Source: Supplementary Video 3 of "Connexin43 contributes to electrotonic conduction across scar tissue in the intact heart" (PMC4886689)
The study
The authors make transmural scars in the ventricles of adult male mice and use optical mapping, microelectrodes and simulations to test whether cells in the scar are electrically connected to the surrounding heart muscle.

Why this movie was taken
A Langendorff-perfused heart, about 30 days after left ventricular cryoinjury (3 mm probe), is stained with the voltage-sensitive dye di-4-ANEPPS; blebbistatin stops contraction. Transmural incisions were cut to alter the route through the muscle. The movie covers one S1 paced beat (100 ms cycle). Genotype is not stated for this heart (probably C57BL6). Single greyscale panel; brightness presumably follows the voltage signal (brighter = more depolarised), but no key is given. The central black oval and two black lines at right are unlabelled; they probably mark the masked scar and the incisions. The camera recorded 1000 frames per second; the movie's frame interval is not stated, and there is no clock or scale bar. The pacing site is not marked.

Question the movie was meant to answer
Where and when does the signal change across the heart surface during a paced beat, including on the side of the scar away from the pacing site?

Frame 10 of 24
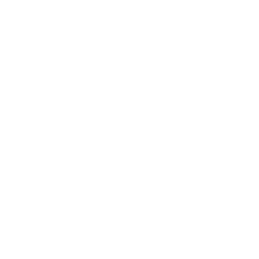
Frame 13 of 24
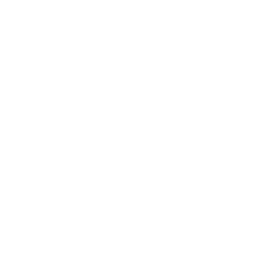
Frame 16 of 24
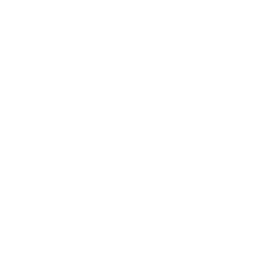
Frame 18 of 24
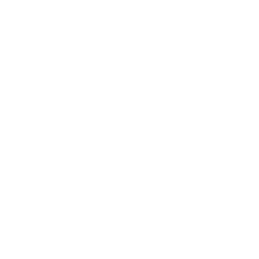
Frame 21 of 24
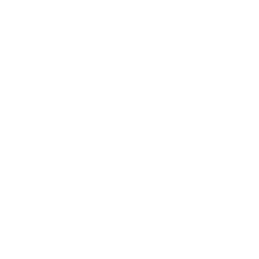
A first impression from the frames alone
Two separate groups of far-border myocytes fire ahead of the muscle around them, on both flanks of a dim middle. Seen: the border is faintly raised by frames 15-16. Two bulges are strong at frames 17-18 and expand outward. At frame 18 a dim finger of muscle separates the bulge nearer the detoured front from that front, except along the rim. Known: coupled cells in a scar can pass current to muscle beyond it, and a wave hugging an obstacle can also reach the border early. Inference: discrete exits, where surviving or coupled strands deliver enough current to fire the muscle, fit better than a single uniform crossing. The scar is masked, so a fast rim strand or a deeper wave is still possible.

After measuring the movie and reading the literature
Two early exit points beyond a heart scar
In one mouse heart, two patches on the far edge of a scar fire about a millisecond before the muscle just outside them; the paper already maps and arrowheads both, and only the upper patch, on the following premature beat, clearly fires without a visible surface path leading to it.

In this heart a paced wave splits to go round a scar. The first reader saw two places on the far border fire before the muscle around them, with a dim stretch between, and proposed that strands in the scar deliver the current.

The strongest point against that reading comes first. On this beat neither site stands clear of the wave beside it. Followed along the rim, the upper site precedes its link to earlier muscle by at most 0.25 frame and the lower by at most 0.31, across nine settings; none of 20 noise-added runs reached half a frame. Near-continuous rim times are what the reader said would weaken the claim.

The picture itself is real. At frame 18 the bulges read 213 and 202 and the border between them 56. The rim leads muscle 4-7 pixels out by 1.1 frames at the upper site and 0.6 at the lower, with noise of at most 0.05 frame.

The better test is the next, premature beat of the same heart, when the upper route is blocked. The upper site again fires early and is now isolated, by 1.5 to 2.6 frames in nine of nine settings, and in 20 of 20 noise runs. The lower site is not: activation runs into it from below, past the inner end of an incision, on both beats. So one site of two, on one beat of two, in one heart, is shown to lack a visible surface path. Even there, weak early signal on the rim above the scar leaves a subthreshold path open.

A route through or under the scar is the best account of the upper site; for the lower I favour a wave round the scar end or past the cut. Strands, cell type and any signal inside the scar are untested, because the scar is masked. A deep wave cannot be excluded. The authors' sections found no myocyte more than 50 micrometres from the scar border, though they allow a few. I withdraw an argument from fast rim speed: it was an effect of the angle of the front.

The finding is already in the paper. Figure 6C puts arrowheads on both sites for this beat, Figure 6D for the premature beat, and the text and legend credit electrotonic spread, with five hearts. Their Figure 5 adds that pacing inside such a scar excites the border first at one point. The brief's black lines at right are electrode leads.

What remains is a caution about which beat and which site carry the evidence.

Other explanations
1. Wave hugging the rim, or a rim strand. Upper site 35% on S1, 10% on S2; lower site 50%. For: near-continuous rim times. Against, upper site only: S2 isolation.
2. Deep or cavity-side wave breaking through: about 20%. Fits the S2 isolation as well as scar crossing does; one-surface mapping cannot separate them. Scars and cuts are reported transmural, which leaves a route round the cavity.
3. Leak past the inner end of the lower incision: about 35% for the lower site (overlaps rival 1). The bulge straddles the drawn cut.
4. Surviving myocyte strands: about 20%, overlapping the main explanation. Against: no myocyte found more than 50 um from the border, though the authors allow that a few may exist. For: only the speed comparison in the novel case.
5. Light scatter, smoothing or display scaling: about 10% as the main cause. It could supply the faint foot at frames 15-16, but the sites show full upstrokes and the bulge grows outward.

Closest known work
PMC4886689 (source, opened): same movie, same two sites, same scar-crossing reading. Left over here: depth and noise tests showing that S1 isolation is weak, that S2 isolation holds for the upper site only, and that rim continuity is unresolved. This is a check on the evidence, not a new phenomenon.
PMC6199960 (opened, passages): rat infarcts; discrete layers of entrained action potentials in scar, favouring surviving myocardium; cites the source paper. Differs in species and injury; I saw no paired far-border exits in the passages read.
PMC5940892 (opened, passages): mouse infarct; slow conduction into scar, 0.05 mm/ms, faster with added Cx43. No paired exits in the passages read.
PMC7018966 (opened, passages): same group, RV thermal scars, decay constant 0.48 mm; current injection rather than a paced crossing.

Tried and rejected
Withdrawn from my first version: the fast apparent rim speed (1.9-2.8 mm per frame) as evidence for a route under the mask. Local fits show that the fast stretch (85-115 deg) is where the front meets the rim obliquely from outside; at the upper site the true local speed is only 0.4-0.5 mm per frame. The lower rim likewise looked fast against nearby muscle (1.25 v 0.4) for no stronger reason.
Rejected: a check's minimum depths (S1 0.4-0.8, lower S2 0.5-0.7). My mask had removed 41 of 457 near-rim pixels and cut the rim path; a check restores them, and its values are used instead. A check listed at most seven minima per setting, so its silence on a site meant little.
Rejected: a check rim profile (scar mask merged with background); the black lines as incisions; both S1 sites as isolated breakthroughs. Literature searches found no closer experimental match.

